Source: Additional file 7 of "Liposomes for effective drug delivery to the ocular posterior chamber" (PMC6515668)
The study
The authors load two plant-derived drugs, berberine hydrochloride and chrysophanol, together into liposomes, with or without a coating of the dendrimer PAMAM G3.0, and test them as eye treatments in cultured cells, rabbits and rats.

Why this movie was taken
It is one of four movies of an oxidative-stress test (model group, drug suspension, uncoated liposomes, coated liposomes). This one is the uncoated compound liposome (CBL) group. The cells are ARPE-19 human retinal pigment epithelial cells; the test uses 200 µM hydrogen peroxide for 24 h. The stated final drug concentrations are 0.0040 µM berberine and 0.0020 µM chrysophanol. Green is the probe DCFH-DA, loaded for 20 min, which becomes fluorescent when oxidised and so reports intracellular reactive oxygen species (ROS). Single panel, taken with a live cell imaging analyzer; field 1.70 x 1.27 mm, scale bar 300 µm. Only a few frames; the interval and total duration are not stated, and no clock is printed.

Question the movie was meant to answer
What is the ROS signal in peroxide-exposed cells given uncoated liposomes, and does it change over the recording?

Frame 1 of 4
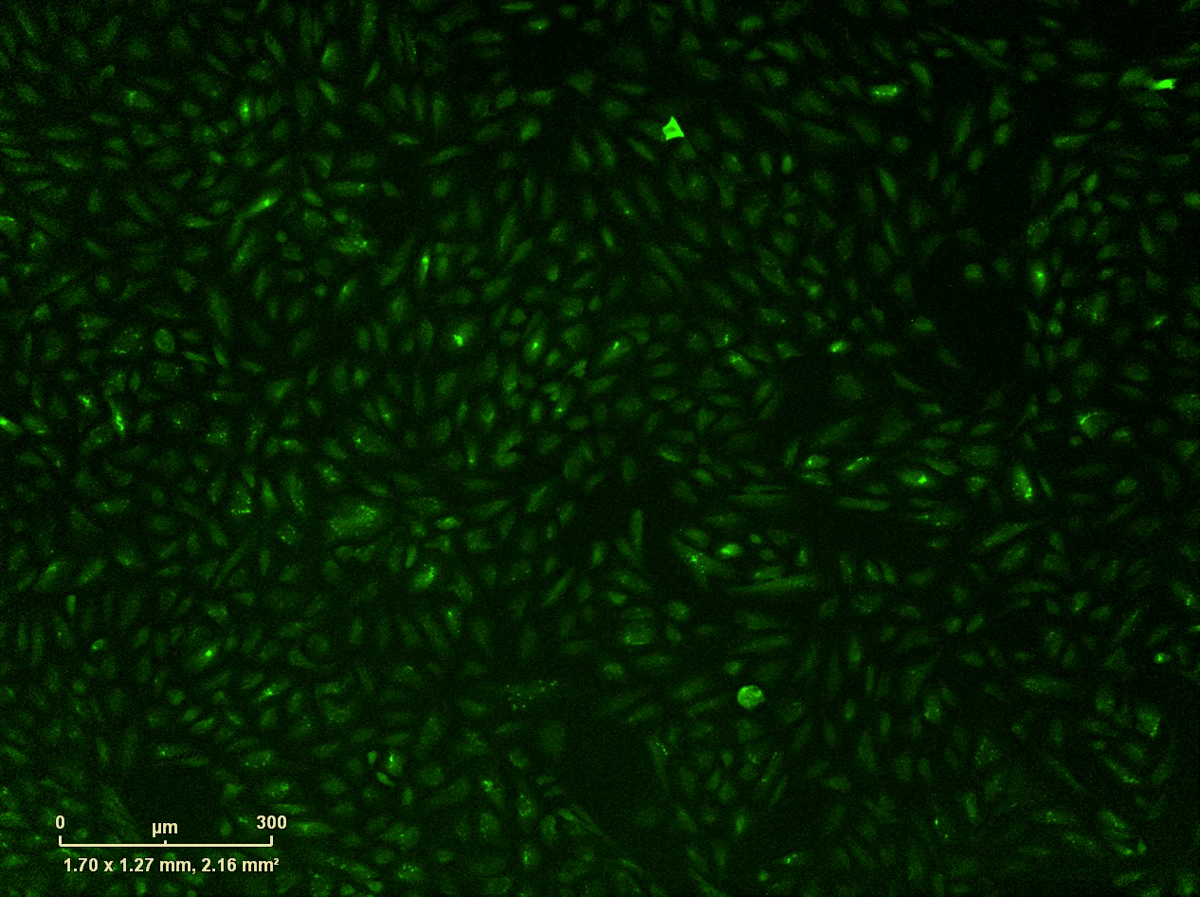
These ARPE-19 cells come from the retinal pigment epithelium, which in the eye lives with intense light, high oxygen and a daily load of oxidisable photoreceptor lipid, and relies on glutathione, catalase and peroxiredoxins to stay in redox balance. Peroxide crosses their membranes and, with cellular iron, can yield hydroxyl radicals that overwhelm those defences. The experiment asks how much oxidant remains when uncoated liposomes deliver berberine and chrysophanol. Esterases inside the cells cleave DCFH-DA and hold it there for a time, and oxidation then makes it fluoresce, so the signal reflects general oxidant activity plus probe loading and retention, not peroxide alone.

At this point most cells carry a weak, diffuse cytoplasmic DCF signal, roughly half that of cells at the start of the authors' model movie. That fits less probe oxidation here, but each group is one field, and loading or retention could also differ. The sheet is largely intact, with spindle-shaped and oval cells still spread and only patchy gaps, which could be cell loss or uneven seeding. A few cells are much brighter, including an angular one and a rounded one, each about 30 µm across and no smaller than its neighbours; they are possibly stressed or detaching. Many others hold bright puncta or a compact spot. The drug-suspension movie shows far fewer sharp puncta, so an inherent feature of these cells, such as lipofuscin, is a weaker explanation than liposomes or the endolysosomes that take them up, though nothing here identifies them.

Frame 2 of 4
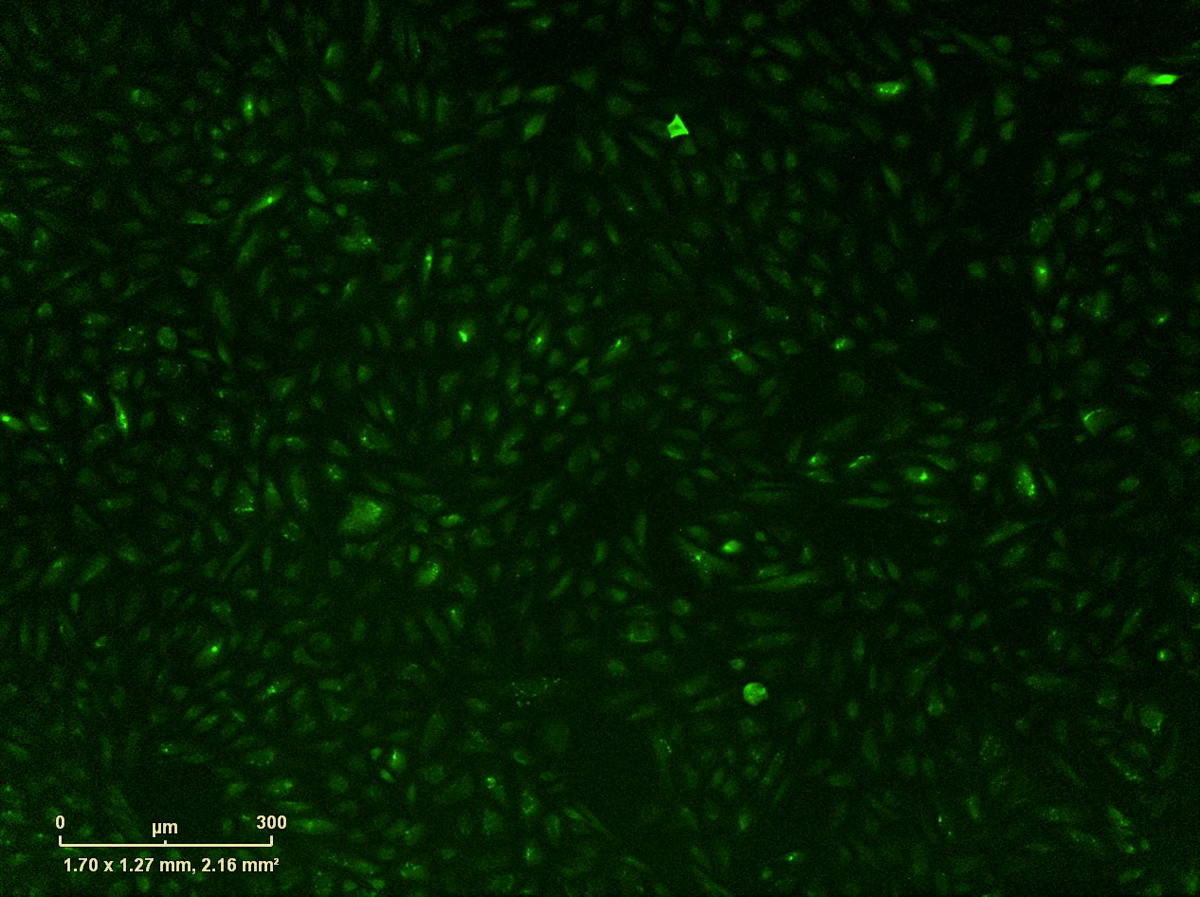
Nearly all the ARPE-19 cells lose diffuse cytoplasmic DCF signal over this interval, typically about 30%, while staying attached and keeping the same neighbours. This need not mean that their ROS fell: DCF is a largely irreversible oxidation product, so a cell dims mainly by losing dye, through leakage or export, or by bleaching. Cells in the authors' model movie also dim at this step, by about a quarter, so the fall is no specific sign of liposome action. Fresh oxidation is at least not outpacing the loss. The bright part of the average spindle cell also shortens, from about 36 to 33 µm, with no change in width, so the thin ends are either retracting or emptying first.

The brightest cells follow the trend weakly. The angular and rounded cells lose only about a tenth of their signal, although the angular one is partly saturated, and one elongated bright cell at the edge of the field brightens, perhaps through a focus change. The largest, granular cell looks brighter because it compacts, from about 78 to 62 µm long, with almost the same total signal; it is probably retracting, and keeping its dye while neighbours lose theirs could reflect slower loss or continued oxidation. Compact spots persist in the same cells but fade almost in step with the cytoplasm, so a separate retained pool is not yet clear. No new wave of detachment appears.

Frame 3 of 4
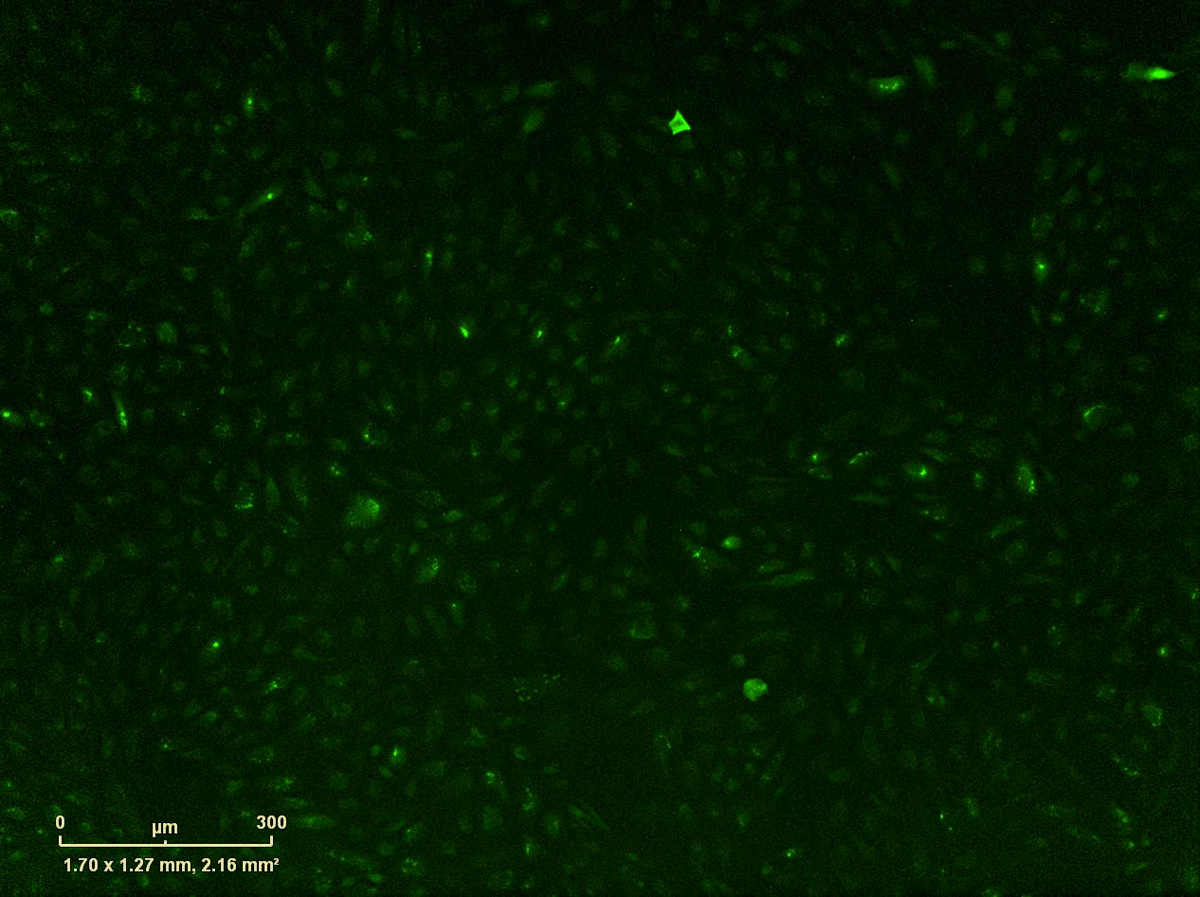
Most ARPE-19 cells keep losing cytosolic DCF and now hold about 40% of their first signal, with about a quarter only just above background. Their outlines keep the same neighbours, so the cells are losing signal without leaving the sheet. The space between cells brightens slightly, which would fit dye passing into the medium and which bleaching alone would not produce, though out-of-focus light or oxidation of probe outside the cells could also do it. In other work, hepatocyte lines lose about half their DCF in 20 minutes (PMC8147027). The bright part of the average spindle cell shortens further, to about 30 µm, at almost constant width.

Compact spots and puncta now dim less than the cytoplasm around them, keeping about 60 to 70% of their first brightness against about half. This favours a bound, enclosed or more stable fluorescent pool, although bleaching at different rates could give the same contrast. Any fresh oxidation is too weak to replace the loss, but this does not show that ROS fell or that the liposomes scavenged it.

The angular cell stays nearly as bright as before, whereas the rounded cell has lost about a quarter of its first signal. The largest, granular cell contracts again, to about 54 µm long, and now loses about a third of its total signal, while the compact bright patch at one end keeps its peak. No spreading death or detachment is visible.

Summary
ARPE-19 cells hold cleaved DCFH inside, and oxidants convert it to fluorescent DCF, so each cell's signal balances new oxidation against dye loss. Times can be given only as frame numbers, and frame 4 repeats frame 3, so there are three time points. In frame 1, most cells carry weak, uneven cytosolic DCF, while a few angular, rounded or granular cells are much brighter. The typical cell keeps about 70% of that signal in frame 2 and 40% in frame 3, while the space between cells brightens slightly. Spots first fade almost in step with the cytoplasm, then clearly less, which suggests a bound, enclosed or more stable fluorescent pool. Leakage or export of DCF, probably with some bleaching, explains the loss best, and new oxidation does not keep pace. The bright part of the average spindle cell shortens from about 36 to 30 µm at almost constant width. Neighbours keep their relative positions and the gaps do not visibly widen, so the sheet shows no spreading collapse.

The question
The movie answers this partly. In frame 1, peroxide-exposed cells given uncoated liposomes show a weak, widespread DCF signal with strong differences between cells. In the authors' companion movies the starting signal per cell is highest in the model group, lower with drug suspension, and lower again with uncoated liposomes, about half the model value; coated liposomes are slightly lower still. That order fits less probe oxidation with treatment, but it rests on one field per group, without unstressed cells or a check on loading. The signal does change, falling from frame 1 to frame 3, but cells in all four movies dim, to about half in the model group and 30 to 40% in the treated groups. The decline in reporter is therefore clear and not specific to the liposomes; a decline in ROS is not shown, because DCF is essentially an irreversible product that can leak or bleach.

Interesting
Sharp puncta and compact spots outlast cytosolic DCF. One cell's field of puncta has only a faint cytosolic signal around it. Similar puncta appear with coated liposomes but few with drug suspension, and I see none as distinct among the bright model cells, which points toward liposomes or the endolysosomes that hold them rather than lipofuscin. Berberine's own fluorescence is less likely: 30 µM berberine imaged in HepG2 cells went to mitochondria and not lysosomes (PMC6487271), against 0.0040 µM here. DCF is also strongly quenched at acid pH (PMC9329753), so acidic lysosomes would need much dye to shine. Identity is unknown; LysoTracker, labelled liposomes and probe-free controls would separate these.

The angular cell keeps strong whole-cell fluorescence while its neighbours fade, and the rounded cell loses only about a quarter. They may have reduced dye export, higher oxidation, or dye bound to protein in dying cells. I am confident that they retain more, not of the cause; saturation hides some loss in the angular cell. Annexin V and a viability dye, with export inhibitors such as probenecid, could test this.

The largest, granular cell shortens from about 78 to 54 µm. Its total signal holds in frame 2 and falls by about a third in frame 3, so its brightening came from compaction, possibly retraction under stress or preparation to divide. Spindle cells in all four groups shorten too, by retraction or by earlier dye loss from thin ends. Phase contrast with a membrane label would distinguish these.

